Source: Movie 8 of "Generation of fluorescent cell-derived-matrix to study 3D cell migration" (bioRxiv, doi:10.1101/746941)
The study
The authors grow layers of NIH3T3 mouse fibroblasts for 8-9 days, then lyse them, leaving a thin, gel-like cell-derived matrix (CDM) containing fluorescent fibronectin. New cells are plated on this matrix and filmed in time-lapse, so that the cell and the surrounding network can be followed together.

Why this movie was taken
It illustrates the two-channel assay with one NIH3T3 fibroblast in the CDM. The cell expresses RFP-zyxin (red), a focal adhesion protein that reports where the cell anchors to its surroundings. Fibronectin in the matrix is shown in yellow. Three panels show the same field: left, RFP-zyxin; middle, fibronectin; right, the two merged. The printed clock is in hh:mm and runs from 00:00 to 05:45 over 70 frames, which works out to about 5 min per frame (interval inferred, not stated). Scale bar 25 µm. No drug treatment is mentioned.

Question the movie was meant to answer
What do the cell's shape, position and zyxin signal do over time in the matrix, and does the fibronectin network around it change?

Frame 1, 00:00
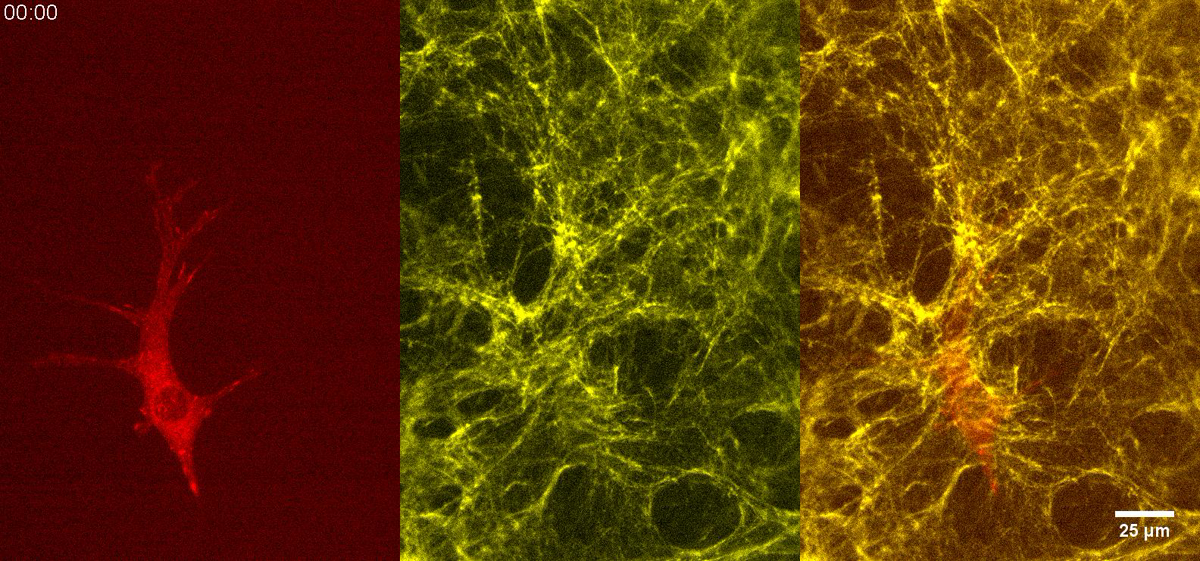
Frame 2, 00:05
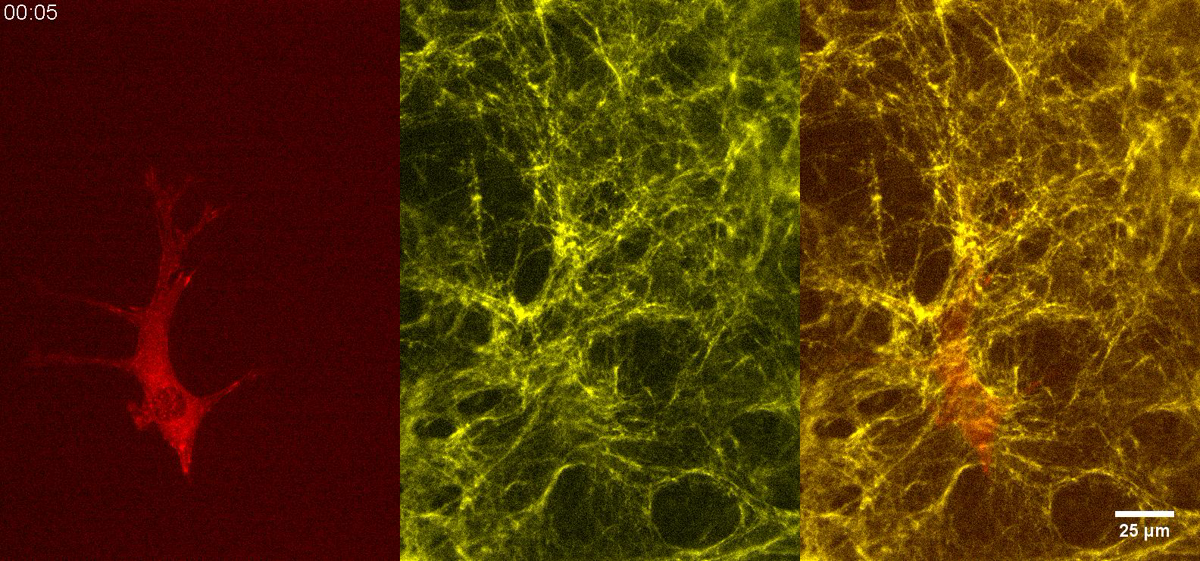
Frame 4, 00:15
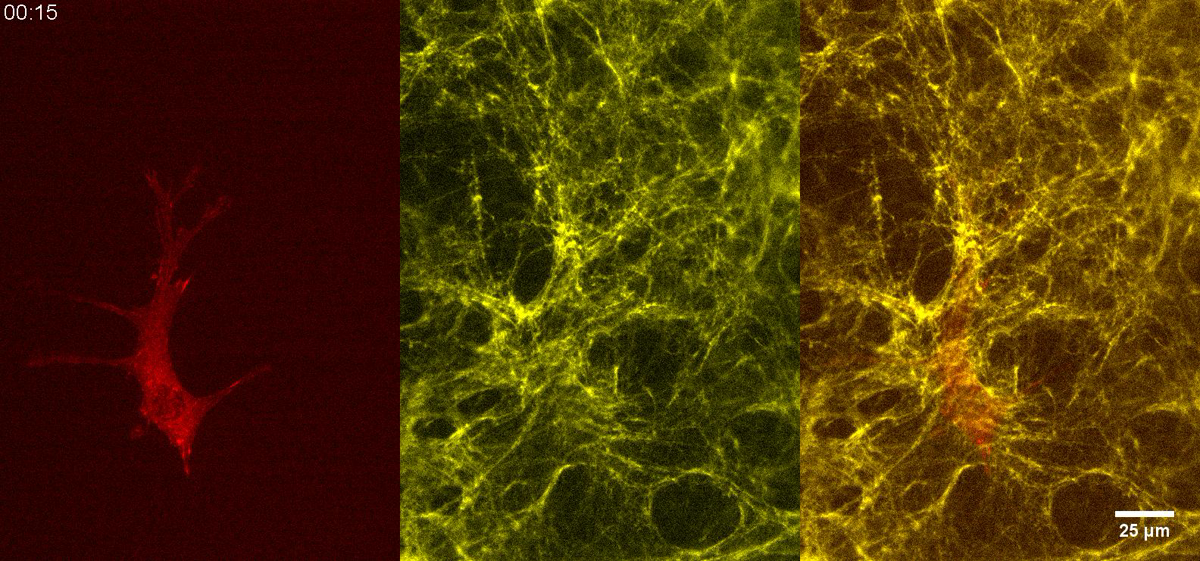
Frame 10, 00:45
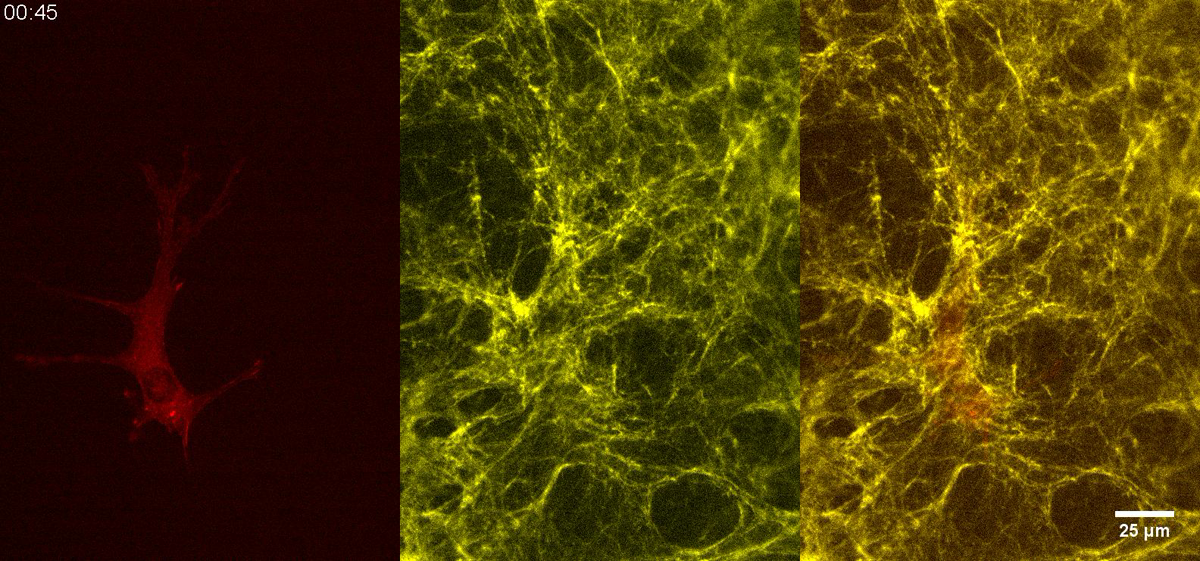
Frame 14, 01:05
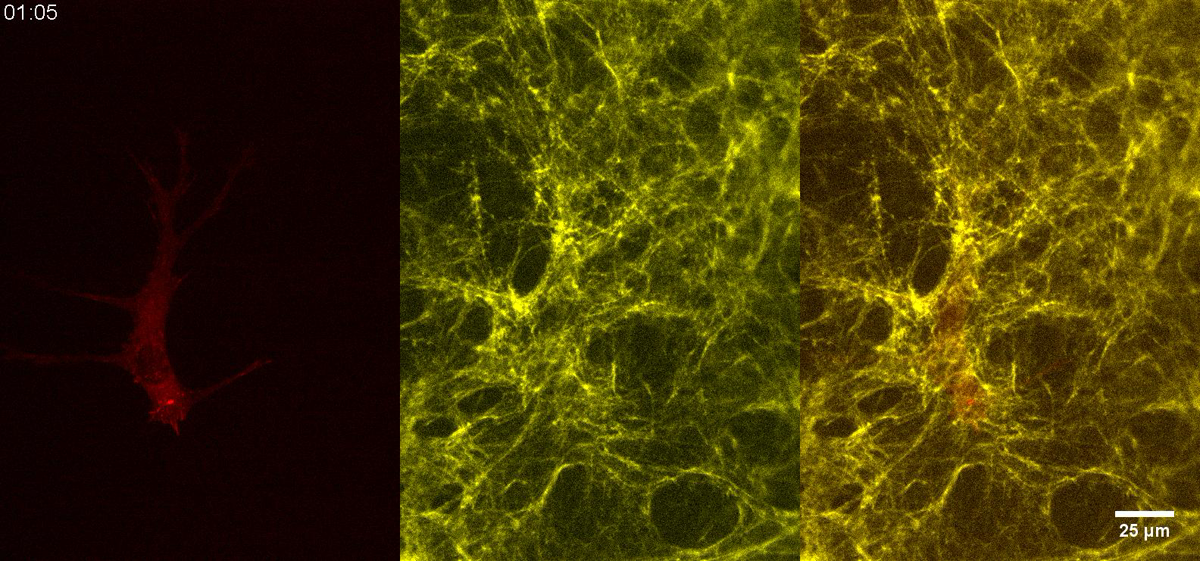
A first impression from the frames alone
The nucleus travels through a front scaffold that moves much less. The nucleus moves roughly 65-70 µm. By eye, the fork point and the root of the upper side process move only about 15-20 µm, closer to the 8-13 µm shift of the adjacent fibronectin. The nucleus-to-fork distance therefore falls from roughly 60 µm to about 20 µm, while the branches beyond the fork lengthen and keep total cell length nearly constant. The nucleus also passes the upper process, which changes from a front-side to a rear-side process without being lost. The cell seems to build and anchor a branched frame and then haul its nucleus into it, more like nucleokinesis in a branched neuron than a rigid shape gliding forward. That mechanism is inferred.

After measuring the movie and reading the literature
Cell body advances past its own slow-moving branches
In one filmed fibroblast in a soft fibrous matrix, the front branch points and a side arm moved about 13-19 µm while the nucleus and the rear of the cell moved about 64-70 µm past or towards them.

What this film cannot test comes first: it has no myosin, centrosome or 3D data and no perturbation, and no other opened movie has a tracked nucleus beside a fork. The mechanism is therefore inferred, and the numbers concern one cell of one.

In that fibroblast, the nucleus moved 69.8 µm in 5.75 h, the two front forks 15.5 and 16.1 µm, and the upper side arm 13-19 µm depending on the landmark. Nearby fibronectin moved 9-12 µm and far corners 1.3-3.7 µm. Branch points thus largely ride with fibres, though the upper fork and upper root moved 7-9 µm more than theirs. The nucleus-to-right-fork gap fell from 75 to 21 µm, and the right branch grew from about 28 to 101 µm. The nucleus passed the upper arm near frame 50. Of three side arms seen early, one survived to the end; a second was passed, persisted behind the nucleus, and was lost by about frame 61.

The first reader's contrast is real, but neuron-like nucleokinesis is not shown. The rear edge moved 67 µm and the lower end of the thick body 64 µm, so nucleus and rear advance together overall. Evidence the other way exists: the thick-body centroid moved only 53 µm, so the nucleus gained about 16 µm on it, above the 2-4 µm tracking error. In frames 1-18 the nucleus moved 21 µm while the rear moved 4.5. Yet in frames 37-54 the body outpaced the nucleus, and part of the gain may be geometric because slow forks bound the body in front. Constant total length is only partly testable, since one branch leaves the field.

Fibres converge ahead of the nucleus in two of three intervals, consistent with front contraction but also containing elastic release. Pulling and rear squeezing are not separated.

By eye, bodies advance into slower forks in two of four other movies opened (Movie 2, NIH3T3; Movie 6, REF52); the other two were not assessable.

The paper calls the movie "typical migration". Figure 6a shows the same cell at four times without remarking on nucleus and fork. The nearest opened paper, by the same group, reports force dipoles on both sides of the nucleus (PMC9395190). Push-pull migration (PMC7480866) and branched 3D protrusions (PMC5893312) are known. What is left is a measured example in one cell of ordinary adhesion-anchored migration, with a side arm kept as the nucleus passes it.

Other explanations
(1) Nucleus hauled separately, as in neuronal nucleokinesis. For: frames 1-18 nucleus 21.4 µm, thick body 12.9, rear 4.5, right fork 0; about 16 µm net gain on thick-body centroid. Against: rear and nucleus totals match (64-67 vs 70); in frames 37-54 the body moves more (10.5 vs 7.1 µm); frames 55-70 rear 12.9 vs nucleus 12.5. The upper end of the thick body is bounded by the slow forks, so part of the gain is geometric. The rear edge is threshold-dependent where the tail is thin. Likelihood 15%.
(2) Rear squeezing instead of front pull: matrix behind moves forward in either case; nucleus leading the rear early is against it. Not separable; a variant of the best explanation.
(3) Drift or landmark replacement: far fibres 1.3-3.7 µm; branch points found in 69-70 of 70 frames, though guided by hand seeds. The upper fork remodels in the first 85 min (8.9 of 16 µm) and advancing cytoplasm may fill the right crotch. Below 5% for the main contrast.
(4) Out-of-plane motion: not testable in this 2D movie; about 5%.

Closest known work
Nearest: PMC9395190 (passages opened), same group and system: contractile-extensile regions on both sides of the nucleus drive migration; nuclear front, back and tail tracked. Left as new: only the nucleus-to-fork distances and side-process fate in one cell; not found in the passages read.
PMC7480866 (passages opened): push-pull model, adhered protrusion then contraction pulls nucleus and cortex forward, versus rear squeezing; simulation.
PMC5893312 (passages opened): highly branched protrusions in 3D collagen, mother protrusions prolonging the nucleus; counts branches.
PMC12757058 (passages opened): branched cells spanning several patterned junctions with competing arms.
PMC6158345 (passages opened): review, nuclear translocation as a key step in 3D.
PMC7642122 (abstract only): leading-process branching and nucleokinesis in interneurons.

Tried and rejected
A Laplacian-of-Gaussian nuclear tracker strayed up to 14 px from hand positions; replaced by a disk-minus-ring template. Front-tip motion rejected: middle branch leaves the field. Intensity over time rejected: per-frame display scaling. My first draft put the nuclear gain within the thick body at about 8 µm, near error; the end medians give about 16 µm, so this is corrected. Movies 2 and 6 were read by eye and no numbers are claimed. The fibre map cannot separate active pull from elastic release.

